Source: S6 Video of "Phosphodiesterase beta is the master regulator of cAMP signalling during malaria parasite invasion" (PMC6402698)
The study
The authors use a rapamycin-inducible DiCre system to remove the catalytic domain of phosphodiesterase β (PDEβ), from an enzyme family that breaks down cyclic nucleotides, and test what the enzyme does in blood stage parasites grown in human red blood cells.

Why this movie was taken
It is one of a set comparing merozoites from rapamycin-treated (PDEβ-disrupted) and mock-treated cultures of the conditional line PfPDEβΔcatHA; this one is rapamycin-treated. Purified segmented schizonts (mature parasites containing merozoites) were put in a viewing chamber with red blood cells and filmed on a widefield microscope, 100x oil objective. Single panel, greyscale transmitted light with a shaded-relief look; no fluorescent marker. The methods give one image per 150 ms for 8 min following schizont rupture. The printed clock runs from 0:00:00 to 0:08:40, read here as h:mm:ss; about 350 distinct frames would then be roughly 1.5 s apart, so the file is probably subsampled. Scale bar 5 µm. No structures are labelled.

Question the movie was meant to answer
How do merozoites from a PDEβ-disrupted schizont interact with nearby red blood cells, do the red cells change, and does any merozoite enter one?

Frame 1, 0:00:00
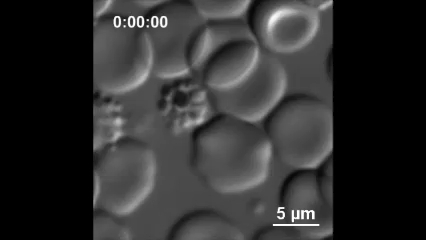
A *P. falciparum* schizont is very close to egress, and its merozoites, each only 1-2 µm long, are still packed together beside their potential hosts. The central cluster is lumpy but rounded, with no smooth red cell outline around it, so any host membrane still holding it is probably thin and nearly emptied. The dense round body within it is probably haemozoin, the crystallised haem left from haemoglobin digestion, in the residual body. A second granular cluster at the field edge may be another schizont.

In normal parasites, cGMP activates the kinase PKG to trigger egress, while cAMP acts through PKA, which phosphorylates the tail of the adhesin AMA1 and is needed for invasion. A freed merozoite attaches, deforms the red cell, turns its apical end to the membrane, forms a tight AMA1-RON junction and drives itself in by actomyosin, within about a minute. The host then often shrinks into a spiky echinocyte.

PDEβ would normally break down cyclic nucleotides, so losing its catalytic domain should leave these signals too high or badly timed. The movie tests which invasion step, if any, then fails.

The nearby red cells are still smooth. The large one touching the cluster has angular sides, without spikes or an obvious indentation by a merozoite, so it gives a baseline for later deformation. No entry is visible.

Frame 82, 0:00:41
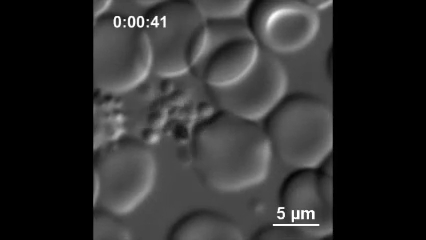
The schizont ruptures here and releases its merozoites, so losing PDEβ has not blocked egress in this parasite. Until now the merozoites were probably held together by a thin, weakened host membrane. For about 34 s they shift around the central haemozoin within a rounded cluster, and a small particle then projects from its edge. By 0:00:41 the cluster has broken open, with separate merozoites scattered over several micrometres and the haemozoin carried some 4 µm toward the large red cell.

This abrupt release fits the known pathway, in which PKG triggers discharge of the protease SUB1, the vacuole membrane breaks down, and the protease SERA6 cuts the host's spectrin skeleton. The weakened red cell membrane then opens, and its outward curling probably helps to fling merozoites out.

Some merozoites now lie against the large red cell, but its outline shows no clear new indentation, and no entry is visible. Contact alone does not show adhesion, so the invasion test is only beginning.

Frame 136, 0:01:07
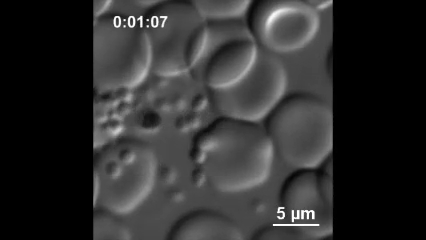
The merozoites are now meeting host cells, and the large red cell may be starting to respond. Over 26 s the loose cluster spreads into individual merozoites. One reaches the large red cell by 0:00:50 and shifts slightly inward over its surface until about 0:01:03, while others reach the red cell below the second cluster. By 0:01:07 several merozoites line the large cell's near margin, which has become uneven, with a new ridge beside them. This is probably early membrane deformation, which in normal parasites depends on adhesin binding and actomyosin force, although overlapping merozoites could exaggerate it.

Brownian motion and flow could account for much of the dispersal, so arrival alone does not show motility. A merozoite seen over a red cell may simply lie above or below it, and none shows progressive entry. The haemozoin, probably in the residual body, has drifted away from the large red cell, and no red cell has become spiky.

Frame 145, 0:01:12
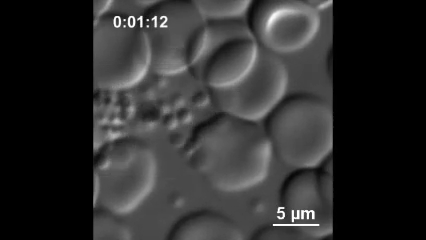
The merozoites are still changing partners and position within seconds, so few contacts look secure. On the large red cell, the ridge beside the merozoites flattens between 0:01:08 and 0:01:10, and by 0:01:12 the near margin is straighter and extends outward, with merozoites at its lower end. If the ridge was host deformation, it was brief and has partly relaxed, as an elastic spectrin-supported membrane would when the force on it eases. Merozoites moving outward or out of focus could produce the same change, so the previous note's deformation remains uncertain.

On the red cell below the second cluster, two merozoites shift over the surface. By 0:01:12 one lies near the cell's edge, while the other's sharp outline has given way to a broad, faint contour. That could be a shallow dent or simply a defocused merozoite; a sudden fade without progressive penetration is not evidence of entry. Their movement could reflect gliding or loose, drifting attachment. No red cell has become spiky.

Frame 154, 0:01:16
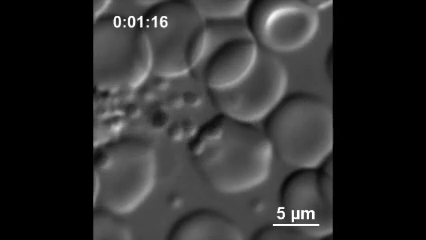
The large red cell is probably being deformed again where merozoites crowd its near margin, because the stepped ridge returns there within about a second, between 0:01:15 and 0:01:16, after the margin had stayed fairly smooth. A ridge that forms, flattens and re-forms suggests intermittent pushing or pulling on an elastic membrane. Normally that needs adhesin binding and parasite actomyosin, so some of this machinery may still work without PDEβ's catalytic domain. Overlapping merozoites could still mimic it, and the merozoite that sharpened over the cell's lower edge at 0:01:15 has faded again without visible penetration.

The red cell above the second cluster loses its rounded lower margin from about 0:01:14 and now tapers to a corner beside merozoites, a possible second deformation. The second cluster is loosening, with one merozoite separating toward the haemozoin.

On the red cell below, the broad contour vanishes by 0:01:14, so it was transient and not evidence of entry. Neighbouring free merozoites keep shifting, and no spiky red cells are visible.

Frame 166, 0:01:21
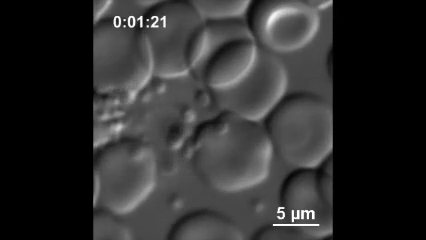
The merozoites keep working at the large red cell's margin, and the cell still changes shape without letting one in. The stepped ridge bulges outward until about 0:01:18. By 0:01:19 the pointed lower corner has gone and the margin is scalloped and partly drawn in, a shape that persists at 0:01:21. This strengthens the case for real membrane deformation, probably from merozoites that bind, push or pull and then slip. One merozoite remains just inside the upper edge, but shows no progressive penetration.

Contacts elsewhere are still loose. On the lower red cell, a merozoite moves about 2.5 µm across the surface between 0:01:19 and 0:01:21, and a free one reaches the overlapping red cells. The haemozoin, which cannot move itself, shifts some 2.5 µm between 0:01:18 and 0:01:19, but in a different direction, and then almost stops while the merozoite travels. A uniform flow therefore cannot explain both. Local currents, tugging by the merozoite beside the haemozoin, or gliding remain possible. Two merozoites below the upper cells barely move, suggesting that they are attached or sheltered. No red cell has become spiky.

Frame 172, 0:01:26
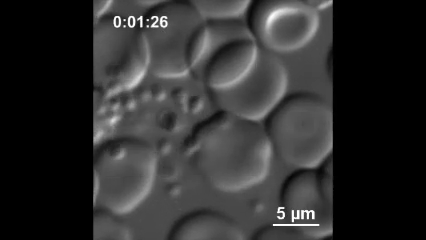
Deformation now shifts to the red cell above the second cluster, while the large red cell relaxes. The upper cell's lower margin is fairly smooth at 0:01:22. From 0:01:24 it breaks up where merozoites crowd it, and by 0:01:26 it is drawn into a tapering corner with a dark depression just inside. That pattern suggests membrane being pulled or indented, though a merozoite beneath the cell could add to it. On the large red cell, the scalloped margin straightens and the merozoite at its upper edge fades from view; those at the lower end remain. Deformation there has again failed to progress to visible entry.

On the lower red cell, a merozoite crosses the surface in about five seconds, looking briefly ring-like before sharpening near the opposite edge. The ring was probably defocus rather than internalisation, and such movement argues against a tight junction. Gliding or drift could explain it. The second cluster is also separating into individual merozoites. No red cell is spiky.

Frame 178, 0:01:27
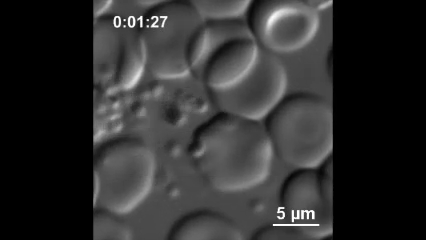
The red cell above the second cluster now undergoes the strongest deformation so far, probably buckling as attached merozoites pull or push on its lower edge. Within about a second, the dark depression of the last note is replaced by a long crease running several micrometres up from the crowded margin, while the cell's free side draws in by roughly half a micrometre. A bend reaching so far from the contacts fits force spreading through the spectrin-supported membrane. In normal parasites, strong deformation depends on adhesin binding and actomyosin, so both may still work here; tilting of the cell or an overlapping neighbour could also contribute.

At the large red cell, the outward-drawn lower corner pulls back and a merozoite sharpens just inside it, perhaps seated in a shallow dent. No constriction or progressive entry shows. The merozoite on the lower red cell apparently slips off toward the second cluster, so that contact was reversible. No red cell is spiky.

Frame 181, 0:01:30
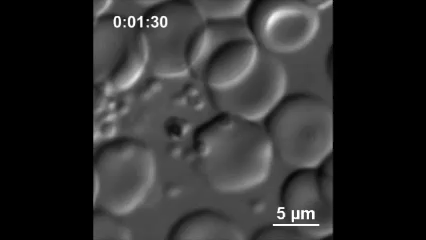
The large red cell now shows its clearest response, a brief wave of deformation that spreads inward from its merozoites and quickly subsides. At 0:01:29 a broad fold runs about 2-3 µm into the cell from the crowded near margin. By 0:01:30 the fold has mostly gone, leaving the lower corner drawn in by roughly half a micrometre, with one merozoite at the notch and another just outside. Such a reach and rapid recovery suit an elastic membrane skeleton pulled at attachment sites, probably by parasite actomyosin. The merozoite shows no constriction or steady advance, so this still looks like pre-invasion deformation.

The upper cell's long crease becomes a softer, slanting shadow as its free edge moves back out, so that buckling was also reversible. On the lower red cell, a merozoite appears near the upper edge at 0:01:29, then fades to a faint contour, which is not evidence of entry.

The haemozoin shifts about 1.7 µm while a free merozoite close by barely moves, which argues against uniform flow; local currents or tugging by its adjoining merozoite are possible.

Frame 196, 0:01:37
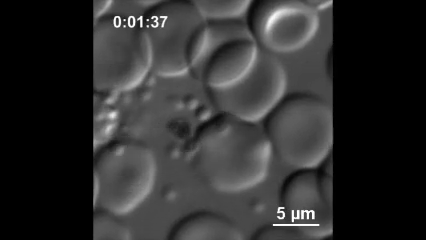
The large red cell buckles briefly once more, and the merozoite seated at its lower corner then loses its hold, so another deformation ends without entry. The notch is still present at 0:01:31. At 0:01:32 a short fold again runs inward from the crowded margin, and it is gone about a second later. The merozoite then moves outward, and by 0:01:37 it, or a neighbour in the same group, lies just outside a straighter margin. Repeated waves of this kind also precede invasion by normal merozoites (PMC4344246), but this attachment was probably weak, with no tight junction to hold it. A small irregularity remains at the upper edge.

The upper red cell also recovers: its internal shadow fades mainly after 0:01:35 and its free edge moves out by nearly half a micrometre, as expected when strain on an elastic membrane eases. A change in tilt could add to this.

On the lower red cell, the faint merozoite sharpens again by 0:01:33 and stays near the upper edge for about four seconds. This supports defocus over internalisation, and it is a steadier contact than the earlier ones there. Other merozoites shift toward the large cell's upper corner. No red cell is spiky.

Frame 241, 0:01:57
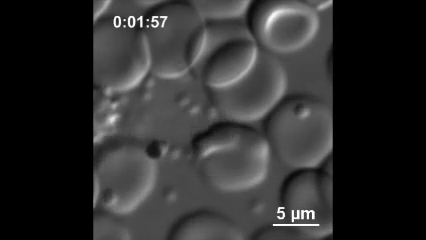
The large red cell now undergoes its strongest deformation yet, probably because merozoites at its near margin are pulling or wrapping the membrane. The cell keeps a modest notch there through 0:01:54. By 0:01:57 a fold about 4 µm long crosses its upper part, and the upper margin has drawn in by roughly 1 µm, opening a gap from the overlapping red cells. The nearest overlapping cell loses its pointed corner and rounds up, as expected once that contact is released. Such deep buckling suggests that adhesion and actomyosin can still load the host skeleton without PDEβ's catalytic domain. A merozoite could be hidden by the fold, so entry is neither visible nor excluded at this instant.

Elsewhere contacts still turn over. The lower cell's steadier merozoite is gone by 0:01:43, and one holds near its opposite edge from 0:01:47. Another reaches the red cell beyond the large one by 0:01:50, then shifts about 2.5 µm between 0:01:54 and 0:01:57, too mobile for a tight junction. No red cell is spiky.

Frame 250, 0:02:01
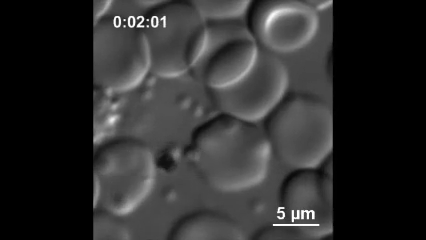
The large red cell springs back from its deepest buckle, and nothing shows that a merozoite entered during it. The long fold fades over about three seconds, fastest between 0:01:58 and 0:01:59, while the upper margin moves out by nearly 1 µm and again presses the overlapping red cell into a corner. This fits elastic recoil of the spectrin skeleton as parasite force eases. A merozoite shows at the cell's near corner from 0:01:59, still projecting from the edge at 0:02:01, so the fold may have been its work. It could still be attached, but shows no progressive entry.

The strain now appears on the lower red cell: from 0:01:59 its surface becomes uneven and its near side more angular, while the merozoite near its edge loses its bright outline and leaves a dark dimple. That may be a real indentation, or partial defocus. On the red cell beyond, the merozoite moves to the margin by 0:01:59 and is gone a second later, another reversible contact. No red cell is spiky.

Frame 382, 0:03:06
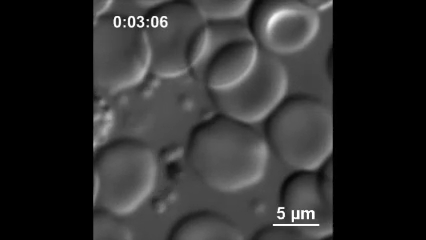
The large and lower red cells recover from the burst of deformation without visible invasion, while merozoites keep making contacts that do not last and the upper red cell begins to deform again.

On the lower red cell, merozoites cross the surface and slip off over the far edge at about 0:02:03, 0:02:12 and 0:02:39. Each time the edge seems drawn into a short tab, roughly 1 µm long, that is gone within about two seconds. A departing parasite may be pulling out membrane, although a merozoite straddling the edge could look similar. By 0:02:45 the edge is smooth.

On the large red cell, a merozoite holds over the upper margin until about 0:02:37. One then appears along the near margin until 0:02:48, and another touches the near corner at 0:02:55-0:02:58 before apparently leaving toward the haemozoin. A further one is lodged outside, in the angle between this cell and the overlapping one. The near margin has rounded outward, as expected when the elastic skeleton is unloaded. No new internal parasite or spiky host suggests entry, although a brief event could be missed.

From about 0:02:44 the upper cell's margin above the second cluster flattens, and by 0:03:06 it is concave, so prolonged contact there may be loading its membrane.

Over two minutes after release, this fits weak or unproductive attachment following PDEβ loss, perhaps from mistimed cyclic nucleotide signalling; the movie alone cannot identify the failed molecule. The pair below the upper cells stays put, so persistence alone does not lead to invasion.

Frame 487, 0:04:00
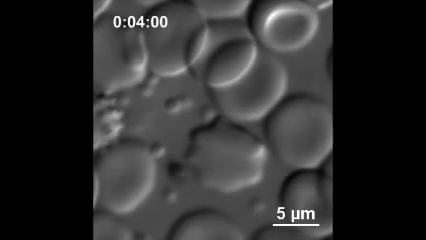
The large red cell now changes in a new way, possibly the start of echinocytosis. Its upper near margin becomes concave from about 0:03:27, beside the merozoite still lodged in the angle with the overlapping cell. Corners sharpen by 0:03:50, and by 0:04:00 that edge is jagged, with a broad shadow inside and sharper corners even on the far side. Earlier deformations spread from merozoites within seconds; this one grows over half a minute and reaches the far side, so the whole cell may be responding. In other work, echinocytosis starts about a minute after a merozoite's first contact, and it still occurs when AMA1-RON2 binding is blocked but not when RH5-basigin binding is (PMC4344246). It therefore would not prove invasion, and no internal parasite is visible. Reversible buckling remains possible.

The upper red cell's deformation also deepens. At about 0:03:40, as the second cluster shifts, its lower edge gains a sharp corner and an internal depression, which persist through 0:04:00. A merozoite stays at the lower red cell's edge from about 0:03:09 without entering, well beyond the normal invasion time. Another crosses the red cell beyond the large one from 0:03:21 and is gone by 0:03:42.

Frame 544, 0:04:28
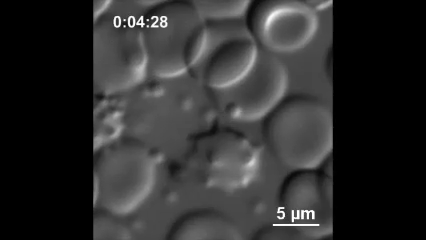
The large red cell is now undergoing echinocytosis, which settles the last note's doubt about reversible buckling. Its corners sharpen by 0:04:05, several bumps rise across its surface by 0:04:09, and through 0:04:28 the spikes persist while the margins draw in. The change is fastest between 0:04:05 and 0:04:09 and now involves the whole cell. Calcium entry, with potassium and water loss and membrane-skeleton changes, is a likely cause. Because neighbouring red cells stay smooth, a chamber-wide osmotic effect is unlikely; merozoite contact, perhaps through RH5-basigin and rhoptry discharge (PMC4344246), probably triggered it.

One long point remains against the merozoite lodged at the upper corner while the membrane on either side draws away. That merozoite hardly moves, so it may be anchoring the host membrane, although a spike could point there by chance.

So this parasite may reach a late pre-invasion step without PDEβ's catalytic domain. No merozoite is seen entering, and the dark hollow inside is probably a fold between spikes, although a hidden parasite cannot be excluded.

A second merozoite, probably from the free pair nearby, passes this same corner at 0:04:04-0:04:10 and holds near the edge of the adjoining overlapping cell from about 0:04:14, without visible deformation or entry. The cell was already jagged, so this late visitor did not start the response. The lower red cell's merozoite also remains outside.

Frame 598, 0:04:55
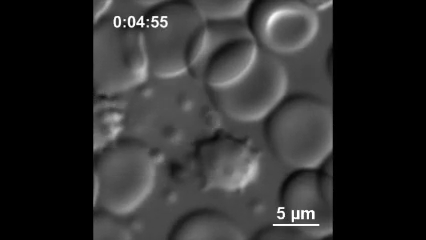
The large red cell stays an echinocyte, so the response has become a sustained remodelling of the host and no longer the seconds-long elastic buckling seen before. It keeps shrinking in outline: its upper and near margins draw in by almost 1 µm over the interval, consistent with continuing ion and water loss. The long point separates from the merozoite at the upper corner between about 0:04:40 and 0:04:50, and the merozoite stays where it was. Any adhesion there has therefore failed, without entry. The dark hollow inside fades by about 0:04:41, which supports a fold over a hidden parasite. A small round spot appears at 0:04:55 among other faint hollows, so it is probably another dimple between spikes.

Free merozoites still fail to commit. The one on the overlapping red cell slips from its edge, and it or another crosses the surface at 0:04:47, reaches the margin at 0:04:50 and by 0:04:55 has moved into the gap beside the echinocyte, so the hold in the last note was reversible. Another leaves the area below the upper cells, comes close to the echinocyte at 0:04:47 and then moves off. Gliding or drift could explain both paths; neither suggests a tight junction. The lower red cell's merozoite remains attached outside, and the other red cells show no spikes.

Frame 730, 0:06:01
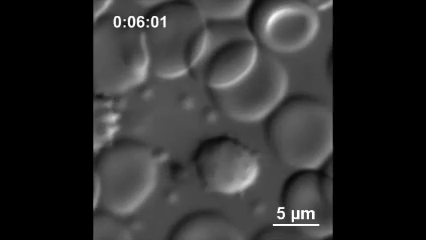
The echinocyte is losing its spikes and rounding up. It stays angular through about 0:05:39, but by 0:05:51 its long lower spike has largely retracted, and by 0:06:01 the outline is smoother, with small bumps left mainly along the upper side and far edge. The cell could be starting to recover as calcium is pumped out and ion balance returns, or passing into a spheroechinocyte, in which spikes shorten as the cell becomes more spherical. Its width barely changes, so the outline cannot separate these. The small round spot of the last note fades along with the spikes, which favours a dimple over an internalised parasite.

Contacts remain unproductive. A merozoite works along the echinocyte's upper edge from the start of the interval until about 0:05:10, moves toward the lower edge of the adjacent overlapping cell by 0:05:17, and is gone by 0:05:30. About 15 s at a host surface is longer than the pre-invasion phase normally takes (PMC4344246), yet it neither pauses in one place nor enters. The lower red cell's merozoite still holds outside, nearly three minutes after it settled there.

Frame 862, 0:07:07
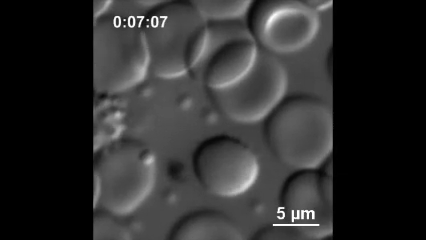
The former echinocyte has lost nearly all its spikes, so the response it began around 0:04:00 is close to its visible end after about three minutes. Its lower edge is nearly smooth by 0:06:34, while fine bumps along the upper side fade more slowly and only slight roughness is left at 0:07:07. The width stays near 6.8 µm. The cell's relief now slopes evenly across its whole width, as over a single dome, whereas before spiking it was steep only at the rim over a flat interior. The cell has therefore become rounder and thicker, which fits passage toward a spherical form better than return to a disc. No ring or internal parasite appears now that the folds have gone, which further weakens the case for a hidden entry.

The lower red cell's merozoite moves from projecting beyond the edge to lying about 1.5 µm further in, mostly between 0:06:12 and 0:06:21, and then nearly stops. It keeps sharp relief without constriction or host deformation, so it has probably rolled or glided onto the upper surface and not entered. Another free merozoite appears beside the second cluster at 0:06:34 and is gone by 0:06:45.

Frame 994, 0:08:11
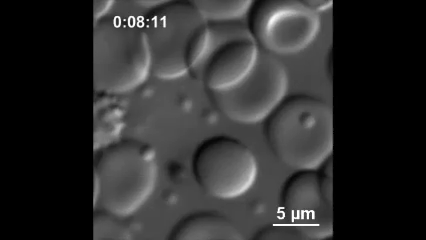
A late merozoite settles on the red cell beyond the former echinocyte, yet triggers neither deformation nor visible entry. It appears over the cell's interior between 0:07:29 and 0:07:41, shifts by about 0.7 µm, then stays nearly still through 0:08:11. Its relief remains sharp and the host outline smooth, so it probably landed on the upper surface and adhered loosely. By over seven minutes after egress, many merozoites have probably lost invasive capacity, so this late contact says little about PDEβ.

The lower red cell's merozoite creeps about half a micrometre back toward the edge, as expected of a parasite still outside.

The former echinocyte loses its last roughness and becomes rounder, with no internal parasite apparent. It keeps a dome-like relief without a flat or dimpled centre, so it has not regained its original disc shape. A true sphere of its 6.8 µm width would hold about 165 fL, against roughly 90 fL in a normal red cell, and would therefore need swelling. A flattened dome about 4 µm thick would hold a normal volume but need less membrane, so some would have to be lost or folded. Thickness is not measured here, so the two remain open.

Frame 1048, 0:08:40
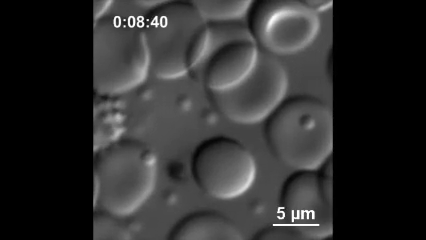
The parasites and red cells have settled into a nearly static endpoint, with merozoites still outside their hosts eight minutes after release. The merozoite on the lower red cell creeps about 0.6 µm along its edge, too slow and small to distinguish weak motility from drift at a loose attachment. The one on the red cell beyond stays put over a smooth surface, and most free merozoites barely move, as expected of cells settled or stuck on the chamber floor and probably spent. The second cluster only jostles in place, and the red cell above it keeps its tapered corner.

The former echinocyte stays smooth and dome-shaped, near 6.7 µm wide, with no visible internal parasite. Its spikes have resolved, but the rounder, narrower shape is stable and is not a return to the original cell.

Across the movie, this PDEβ-disrupted parasite egressed, probably deformed red cells and was followed by echinocytosis of one, but no merozoite visibly entered. That places the likely failure after early host interaction, at or before stable junction formation and entry. In other work, disrupting PDEβ cut invasion by about 70% and over-activated PKA, probably through uncontrolled cAMP (PMC6530879), so cAMP is a plausible cause here. One rupture cannot establish it, and a partial defect would also leave some ruptures without entry.

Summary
*P. falciparum* merozoites must leave one red cell, bind and deform another, form a tight junction and drive themselves in. Cyclic nucleotide signals help to time these steps, so losing PDEβ's catalytic domain should disturb them. Here egress still worked: the schizont broke open between 0:00:34 and 0:00:41, freeing merozoites and haemozoin. Merozoites then touched several red cells, but most contacts were brief. From 0:01:07 the large neighbouring cell probably buckled repeatedly under parasite force, most deeply at 0:01:57, and recoiled within seconds as an elastic spectrin skeleton would. Its margin turned concave from about 0:03:27, beside a lodged merozoite, and was jagged by 0:04:00. It was an echinocyte from about 0:04:05 and had lost nearly all its spikes by 0:07:07. It ended smooth and dome-shaped, about 6.7 µm across against roughly 8.4 µm at the start, so the spikes resolved but the original shape did not return. At 0:08:40 merozoites remained on or between red cells.

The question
The movie answers partly. Merozoites contacted several red cells, and at least one cell clearly changed. Frames around 0:01:21 and 0:01:57 show its probable deformation, and 0:04:28 shows echinocytosis. No merozoite visibly entered: those on two red cells at 0:08:40 keep sharp relief and were never seen constricting or penetrating, and the former echinocyte shows no internal parasite. Folds, focus changes and gaps between frames could hide a brief event. The pattern suggests failure at or before stable junction formation or entry, after early interaction. In other work, merozoites blocked at AMA1-RON2 also deform red cells and cause echinocytosis without invading (PMC4344246), and PDEβ disruption cut invasion by about 70%, probably through uncontrolled cAMP and PKA (PMC6530879). A partial defect like that cannot be judged from one rupture. A mock-treated companion movie of this line also shows echinocytosis, so echinocytosis itself is not a sign of PDEβ loss.

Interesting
1. The former echinocyte ended small and dome-shaped. A 6.7 µm sphere has about 140 µm² of surface, close to a normal red cell's membrane area, so it may have swollen into a sphere through a membrane leak. A lens-like cell of normal volume that had lost membrane would also fit. A spiky cell in a mock-treated movie likewise narrowed by about a fifth and rounded, so this need not depend on PDEβ. Confidence is moderate for rounding and low for its cause; confocal volume imaging and a leak dye would test it.

2. Echinocytosis began over three minutes after egress, but that need not mean a delayed reaction. Normally it starts about a minute after first contact (PMC4344246), and merozoites were still touching this cell at 0:02:37-0:02:58, with one lodged at its upper corner afterwards. A late contact could therefore have triggered RH5-basigin signalling or rhoptry discharge. Which contact did so is uncertain. Calcium-indicator-loaded red cells, anti-basigin or anti-RH5 antibodies, and mock controls would help.

3. One echinocyte point stayed against the merozoite at the upper corner until about 0:04:40-0:04:50, then separated, leaving the parasite in place. The second cluster also loosened but stayed largely together, and the red cell above it flattened from about 0:02:44 and kept a sharp corner from 0:03:40 to the end. Both could be prolonged adhesion without a productive junction. Confidence is low, since a spike or a crowded neighbour could mimic this; membrane dyes and labelled junction proteins would test it.

